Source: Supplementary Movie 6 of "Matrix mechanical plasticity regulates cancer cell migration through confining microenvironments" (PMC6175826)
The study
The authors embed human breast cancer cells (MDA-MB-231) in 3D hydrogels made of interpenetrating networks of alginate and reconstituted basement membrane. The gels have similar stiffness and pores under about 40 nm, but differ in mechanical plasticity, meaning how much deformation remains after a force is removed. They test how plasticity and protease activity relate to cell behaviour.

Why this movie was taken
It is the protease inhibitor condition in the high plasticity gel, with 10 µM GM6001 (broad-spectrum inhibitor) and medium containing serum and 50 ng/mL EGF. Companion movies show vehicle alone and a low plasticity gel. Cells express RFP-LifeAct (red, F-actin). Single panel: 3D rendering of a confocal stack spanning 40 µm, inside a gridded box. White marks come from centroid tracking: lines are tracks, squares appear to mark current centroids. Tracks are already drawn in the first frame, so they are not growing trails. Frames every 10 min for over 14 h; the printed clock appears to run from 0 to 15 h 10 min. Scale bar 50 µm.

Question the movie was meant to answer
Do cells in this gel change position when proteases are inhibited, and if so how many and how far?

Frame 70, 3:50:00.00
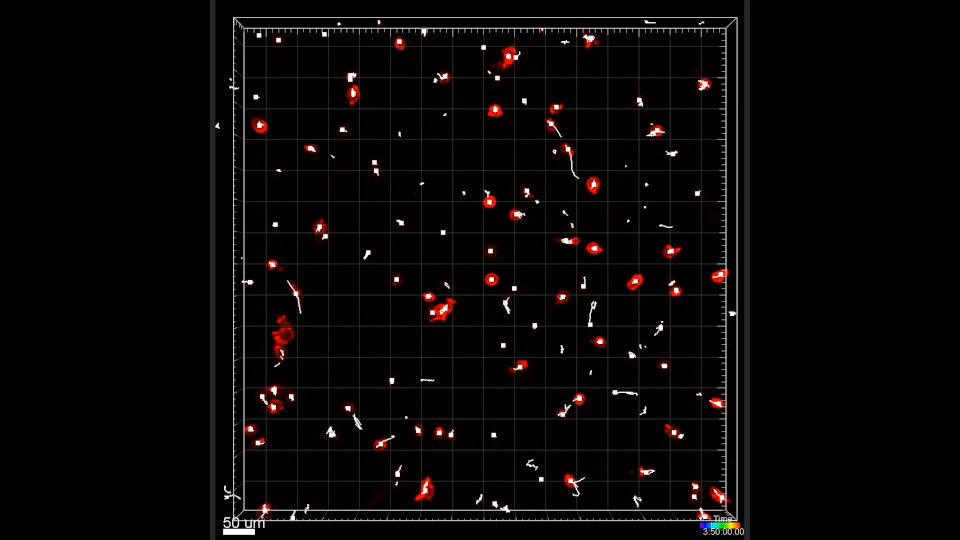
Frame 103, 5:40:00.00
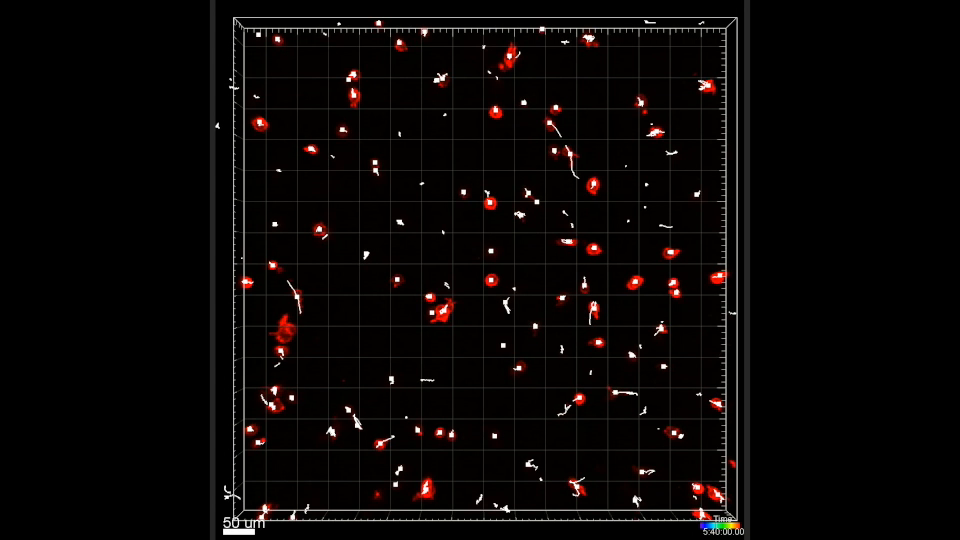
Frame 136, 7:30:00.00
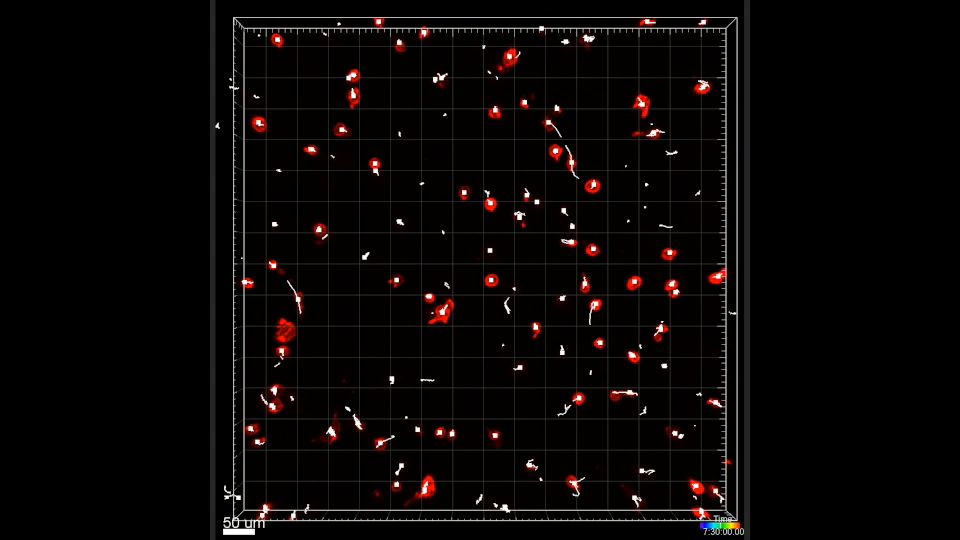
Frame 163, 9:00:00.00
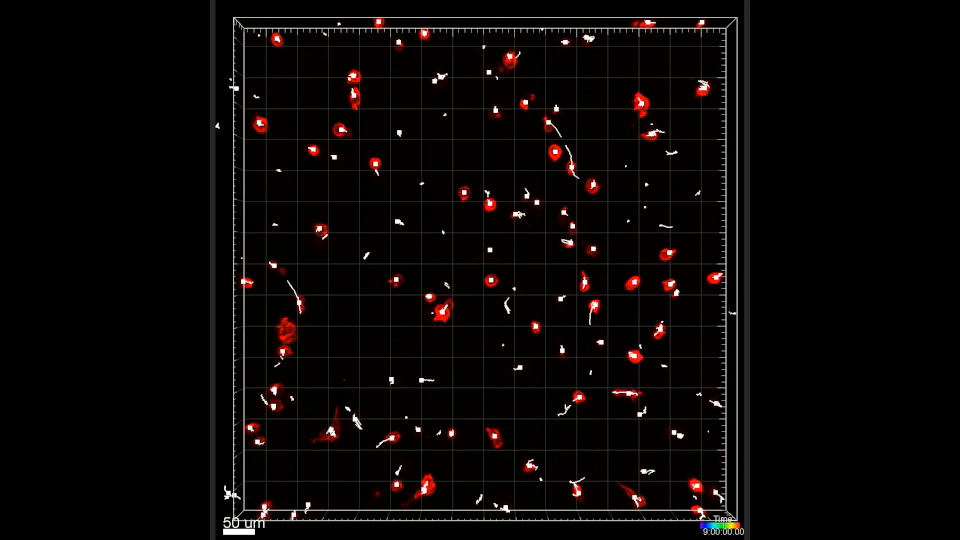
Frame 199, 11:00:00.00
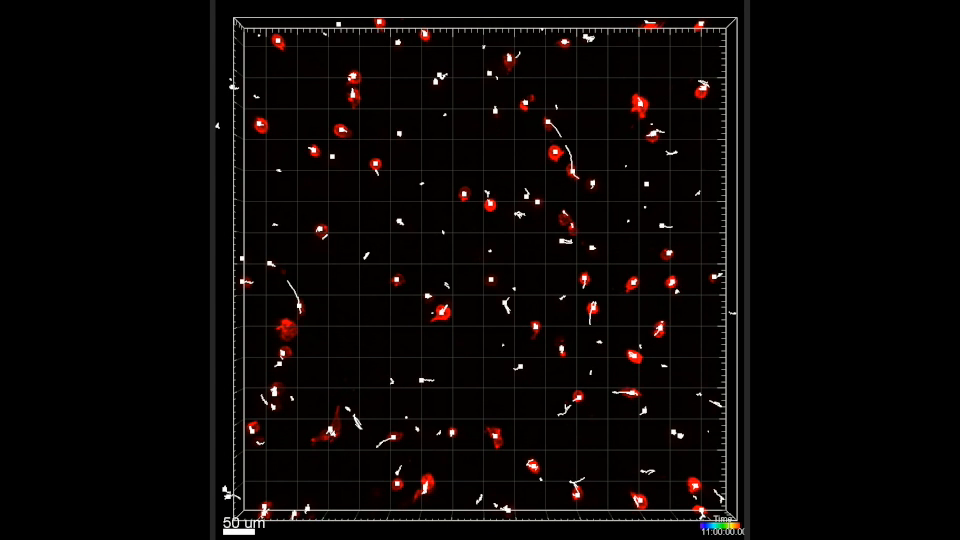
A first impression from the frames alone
A cell steps in the general direction a process had probed and abandoned hours earlier. Seen (notes and track): the cell sends a process in a new direction from about 4:40, withdraws it by about 6:40, stays compact until about 8:30, then carries its F-actin about 15 µm in roughly that direction by 9:00. Inference: in a plastic gel a withdrawn process could leave a lasting opening, so the matrix would store a memory of the probe that later guides the body. Internal polarity memory, through lasting adhesions or cytoskeletal asymmetry, is an alternative. This is one cell and the direction match is approximate.

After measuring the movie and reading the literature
Cell half-withdraws a probe, later follows roughly
With proteases blocked, one cancer cell pushed out a thick process, pulled most but not all of it back, and hours later moved within about 25 degrees of the same direction; the paper already reports push, retract, then migrate, and other cells in this movie did not show a consistent direction match.

The decisive tests are missing or unfavourable. The gel is unlabelled here, so an opening around this cell cannot be checked. The one test I could run over other cells did not support a direction rule: in this movie 4 of 8 step events followed an earlier process within 45 degrees and 4 of 8 pointed more than 90 degrees away. Two of the matches are the focal cell itself, leaving 2 of 6. Movies 3 and 5 gave one usable event each.

The event itself, in one cell, is real. The cell moves about 20 µm at 1.3-1.8 h, rounds up, and from 4.5 h pushes a thick process down and to the right. From 5.2 to 6.3 h this bulb holds 53-62% of the cell's F-actin signal, and its tip lies 34 µm from the old centre at 43 degrees. The field does not drift.

The first reader overstated the withdrawal. At 7.5-8.5 h the region still held 12-19% of the signal against 4-6% before, and the front stayed 18-25 µm out compared with 13 µm. A stub stays visible, and a fresh extension appears at about 8.0 h. The body then moves 22 µm at 65 degrees, 14-25 degrees off the process. It covers about half of the ground the process once held, but most of its new footprint is elsewhere, and one rotation in ten would overlap as well.

So extension, partial withdrawal, re-extension and translocation are seen. What set the direction is untested. The retained protrusion is enough to explain it without a memory in the gel; an opening is not excluded.

The mechanism is the source paper's own. Figure 5 draws it: protrusion, retraction leaving an opening, final protrusion, body movement. Figure 2i shows a cell going through cycles and then migrating. Figure 3 shows oscillating protrusions, including under GM6001. Figure 4g-i shows densification persisting after retraction and channels surviving cell lysis, and Supplementary Figures 7 and 9 add traces and an empty 52 µm channel. The reply to reviewers states the staged scheme.

A further result against a simple reading: in an uncalibrated count, shape cycles were not clearly rarer in low plasticity gel (14 of 84 tracks, against 19 of 85), though the authors measured shorter protrusions there. Long-lived spatial memory is known on patterned surfaces. Only a per-cell angle statistic would be new, and the small sample here does not favour it.

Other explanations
These can overlap with the explanation above.
1) Continuity of the cell's own protrusion or polarity: the stub re-extends. For: signal stays 3-4x baseline and reach 18-25 µm. Against: second extension turned about 20 degrees. Internal polarity itself not measured. About 45% as main cause of direction.
2) Chance alignment. For: one event, 14-25 degree mismatch, about 10% of rotations overlap as well, mixed angles elsewhere. Against: the same neck is reused. About 20%.
3) Pre-existing gel defect. Not testable in a red-only rendering; authors excluded cells in air-bubble voids. About 10%.
4) A second cell supplying the bulb. Against: body dims as bulb brightens, total roughly kept. About 3%.
5) Drift or tracking artefact. Against: shift 0.1 px or less, and the red signal itself moves. Under 2%.

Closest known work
Nearest: PMC6175826 (opened, the source): same gel, cells, sequence and proposed opening, with labelled-gel evidence. Left as new: only a per-cell angle statistic, which my small test does not support.
PMC8257581 (opened): MDCK cells on micropatterned surfaces leave footprints that guide later paths; same memory idea, but 1D/2D and not an opening made by a protrusion.
PMC8786978 (opened at passages): model of invadopodia protrusion-retraction cycles, citing the source; no body-step directions in the passages read.
PMC6744572 (abstract opening only): energy cost and confinement predict path choice.

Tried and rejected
- First angle scan: 9 events, mixed; the farthest-pixel detector flipped ends on the focal cell, so it was replaced.
- Calibrated angle test (direction of pixels outside the steady body, at least 1 h before the step): main 4 of 8 within 45 degrees, 4 of 8 beyond 90. It recovers the focal event at -22 degrees, but with low consistency (R 0.47). One focal match (4.2 h) is the extension itself, not a body step. Some "processes" may be tails, so it is weak both ways.
- Uncalibrated cycle counts: steps in 13 of 85, 4 of 38 and 4 of 84 tracks; round-long-round in 19, 11 and 14 (Movies 6, 3, 5). Against my reading: cycles are not clearly rarer in low plasticity (14 of 84). Scale was fixed at 1.7 µm/px, so not relied on.
- Movie 18: bead overview, not resolvable for this question.
- Drift excluded.

